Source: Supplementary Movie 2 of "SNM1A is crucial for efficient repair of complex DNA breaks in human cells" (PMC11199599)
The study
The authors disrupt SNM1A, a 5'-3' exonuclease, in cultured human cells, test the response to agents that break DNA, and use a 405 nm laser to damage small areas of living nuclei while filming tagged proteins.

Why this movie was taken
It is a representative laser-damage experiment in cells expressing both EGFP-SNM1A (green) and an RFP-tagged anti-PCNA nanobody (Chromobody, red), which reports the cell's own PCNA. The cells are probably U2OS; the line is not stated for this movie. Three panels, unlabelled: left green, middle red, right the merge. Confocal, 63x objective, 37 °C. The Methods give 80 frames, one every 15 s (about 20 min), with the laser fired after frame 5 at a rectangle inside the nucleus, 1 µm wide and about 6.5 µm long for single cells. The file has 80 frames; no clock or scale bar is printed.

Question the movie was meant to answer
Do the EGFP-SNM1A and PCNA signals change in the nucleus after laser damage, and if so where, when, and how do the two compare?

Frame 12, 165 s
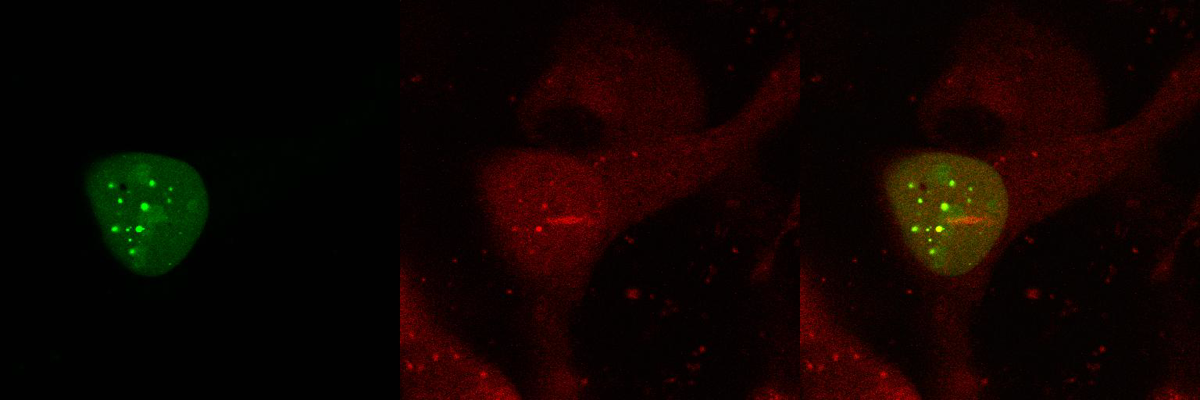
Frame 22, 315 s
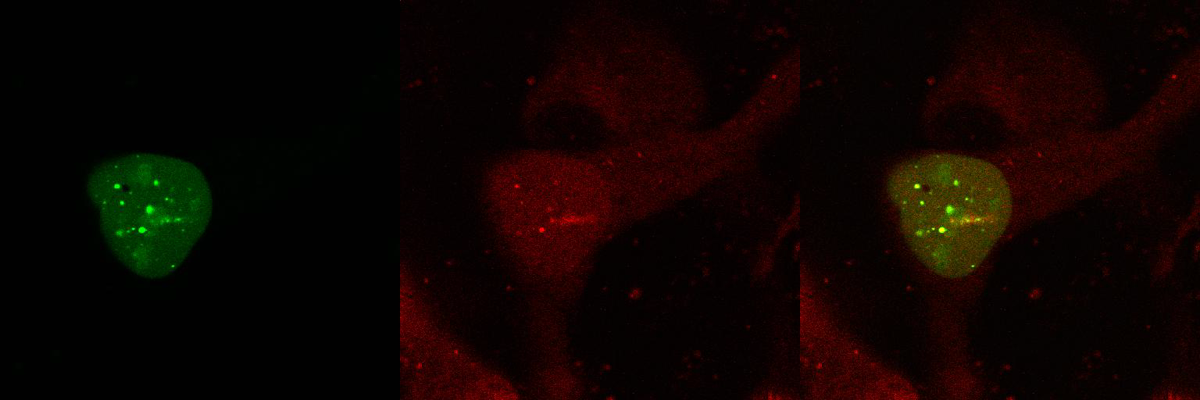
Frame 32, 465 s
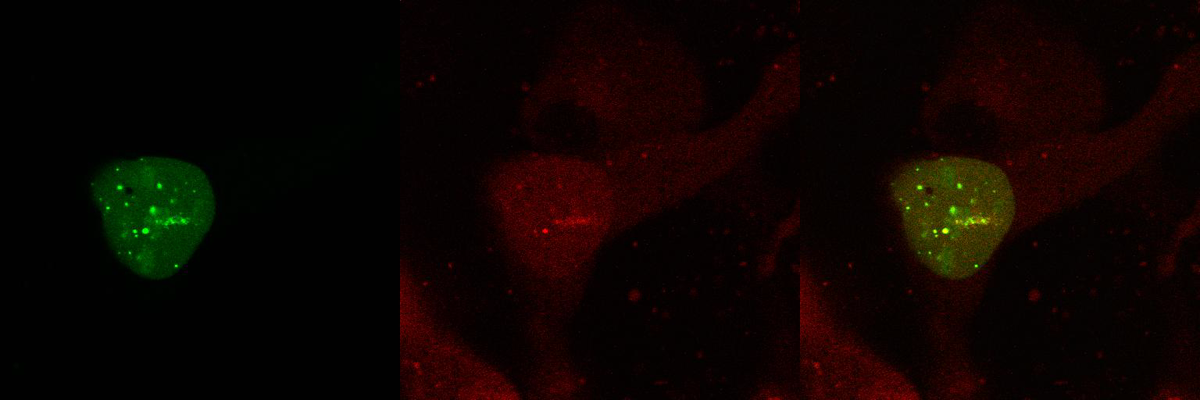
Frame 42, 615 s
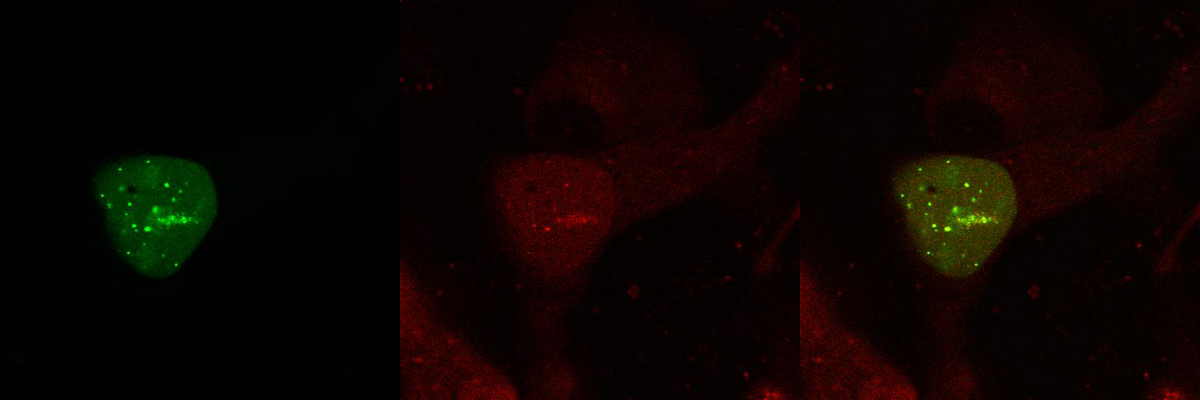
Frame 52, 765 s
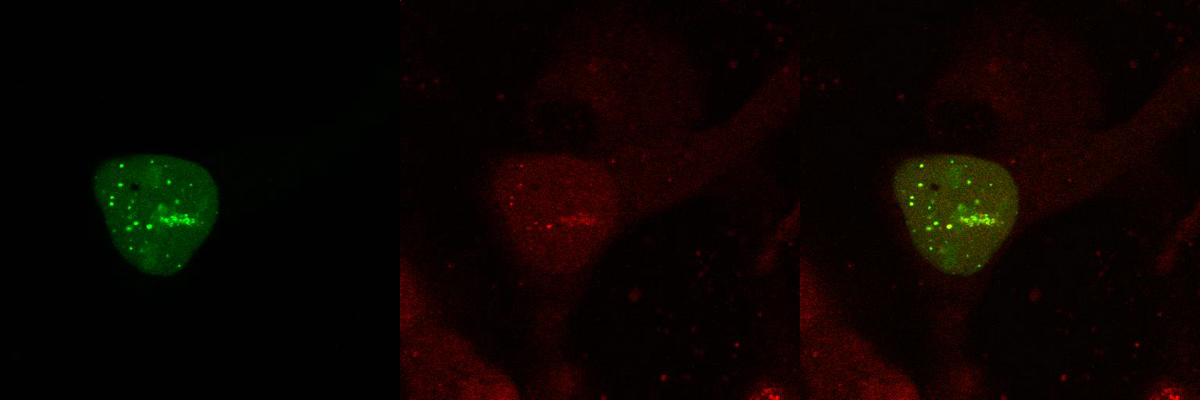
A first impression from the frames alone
SNM1A keeps building for more than ten minutes on an already saturated PCNA track. Seen: the PCNA line is visible by about 105 s and levels off by about 150 s. SNM1A is clear only from about 210-240 s and rises until about 960 s, then holds to the end. SNM1A's bleached pool refills within about 30 s, so bulk diffusion is unlikely to limit it. Known: SNM1A binds PCNA and, through a separate finger, ubiquitin. Inference: the amount of PCNA does not set the amount of SNM1A, and a slowly maturing feature (ubiquitinated PCNA, other ubiquitin marks, processed 5' ends or opened chromatin) may limit it. The bright diffuse SNM1A pool could exaggerate the lag.

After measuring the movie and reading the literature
SNM1A builds up minutes after PCNA
In one laser-damaged nucleus, the clamp protein PCNA fills the damaged strip within about a minute while the repair nuclease SNM1A keeps building for about fifteen, a delay the source paper already plots and links to ubiquitin-tagged PCNA.

Two proteins respond to one laser-damaged strip on different clocks. In this nucleus, the only two-colour cell available (1 of 1), PCNA reaches half its rise in about 45 s. SNM1A recovers from bleaching within 15-30 s, rises clearly above control regions about 90 s after the laser, and reaches half its rise at about 7 min, or 4 min if scaled to mid-movie. Drift, repeated frames, noise and saturation do not account for this.

What cannot be tested here comes first: the movie contains no perturbation, no green-only cell and no FRAP, and no second two-colour movie exists. Cause is therefore unseen in this file.

The slow SNM1A rise itself repeats in 2 of 2 cells. In Movie 1 the cell matching the wild type of Fig. 5B has a half-rise of 5 min. Of the five other, mutant panels, one stops within about 2 min and fades, and four show no recruitment although the laser's bleach dip is there.

Two parts of the first reading change. SNM1A appears earlier than judged by eye. And the flat PCNA track is doubtful: late red copies the green pattern (correlation 0.97), and the bodies keep a constant red/green ratio while nuclear red bleaches by more than half. Green leaking into red is the simplest inference; true co-binding is not excluded, and a nucleolar check gave no consistent coefficient. Corrected by a third, PCNA falls from 2.0 to 1.3; the paper's mean curve also declines, to about 1.5. Uncorrected, red rises late. In either case PCNA's early lead stands, and the paper shows a red strip in cells without SNM1A.

The source paper reports all the essentials. It states that PCNA precedes SNM1A by several minutes, cites this movie, and plots both curves in Supplementary Fig. 11B. UBZ mutation, PCNA-K164R, RAD18 depletion and MG-132 lower late SNM1A, while PCNA recruitment is similar in K164R cells. SNM1A's own nuclease and RNF8/RNF168 are disfavoured. PAR also contributes. Whether the ubiquitin mark matures slowly, or SNM1A is slowly retained, remains untested, because nobody timed the mark at the strip.

One leftover is unexplained. In this cell the large SNM1A bodies fall from 8.1% to 3.7% of nuclear green as the strip rises to 8.7%. They might feed the strip, but could also leave focus, and the Movie 1 cell rises slowly without them. The finding is sound but ordinary.

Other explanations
1. Slow retention on a fixed number of sites. For: the authors assign retention to UBZ. Missing test: FRAP early and late on the strip. About 35%; overlaps the best explanation.
2. Nuclear bodies feed the strip. For: in this cell body excess falls from 8.1% to 3.7% of nuclear green while strip excess rises from 0.9% to 8.7%, so general bleaching alone does not explain the shift; bodies could supply at most about half of the gain as measured, and early body saturation (about 25 pixels) makes that an underestimate of their content. Against: one focal plane, bodies may leave focus; the Movie 1 cell without large bodies also rises slowly. Contribution 10-15%; main cause 5%.
3. Diffuse SNM1A masks early signal. Against: lag survives flank normalisation and control boxes. About 3%. Low or endogenous expression is untested here.
4. SNM1A's own nuclease products (about 3%) or RNF8/RNF168 marks (about 3%): nuclease-dead protein is normal and these depletions do not lower SNM1A. Resection by other nucleases and chromatin opening: untested.
5. Bleed-through shapes late red: about 70%. For: constant body ratio and late pattern match. Against: true co-binding would also match the pattern; the nucleolar test did not return one consistent coefficient, and red fell at the laser frame by more than any chosen coefficient cleanly explains, as direct bleaching could also do. Missing test: green-only cells. It cannot explain PCNA's early lead, and S11E shows a red strip in SNM1A- cells, so the early PCNA strip is genuine.

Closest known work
Nearest: PMC11199599 (source, opened): same lag, same explanation, and many of the proposed tests; nothing central is left as new, only the single-cell doubt about late red.
PMC7607226 (opened at passages; SNM1A review): PIP binding to PCNA, enhanced by RAD18-dependent ubiquitination through UBZ, for foci after MMC or UV; no two-colour kinetics in the passages read.
PMC2039748 (opened at passages): slow, stable PCNA loading at laser sites; no SNM1A.
PMC6284507 (opened at passages): dual-colour laser recruitment; cites PCNA maximum at 4-6 min; no SNM1A.
PMC5648898 (abstract read; opened for laser terms, no match): FAN1 uses PIP plus UBZ to reach ubiquitinated PCNA.

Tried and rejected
Rejected as causes of the lag: drift, repeated frames, control-box noise, saturation. Exponential fit to green: time constant about 1,200 s, ill-defined, so dropped. Nucleolar red/green and the laser-frame dip as measures of bleed-through: not decisive, and the nucleolar one fits no bleed-through worst but a larger coefficient than 33% best under constant PCNA exclusion. First difference images of Movie 1 mutants were inconclusive for strips; replaced by measuring at the bleach dip.

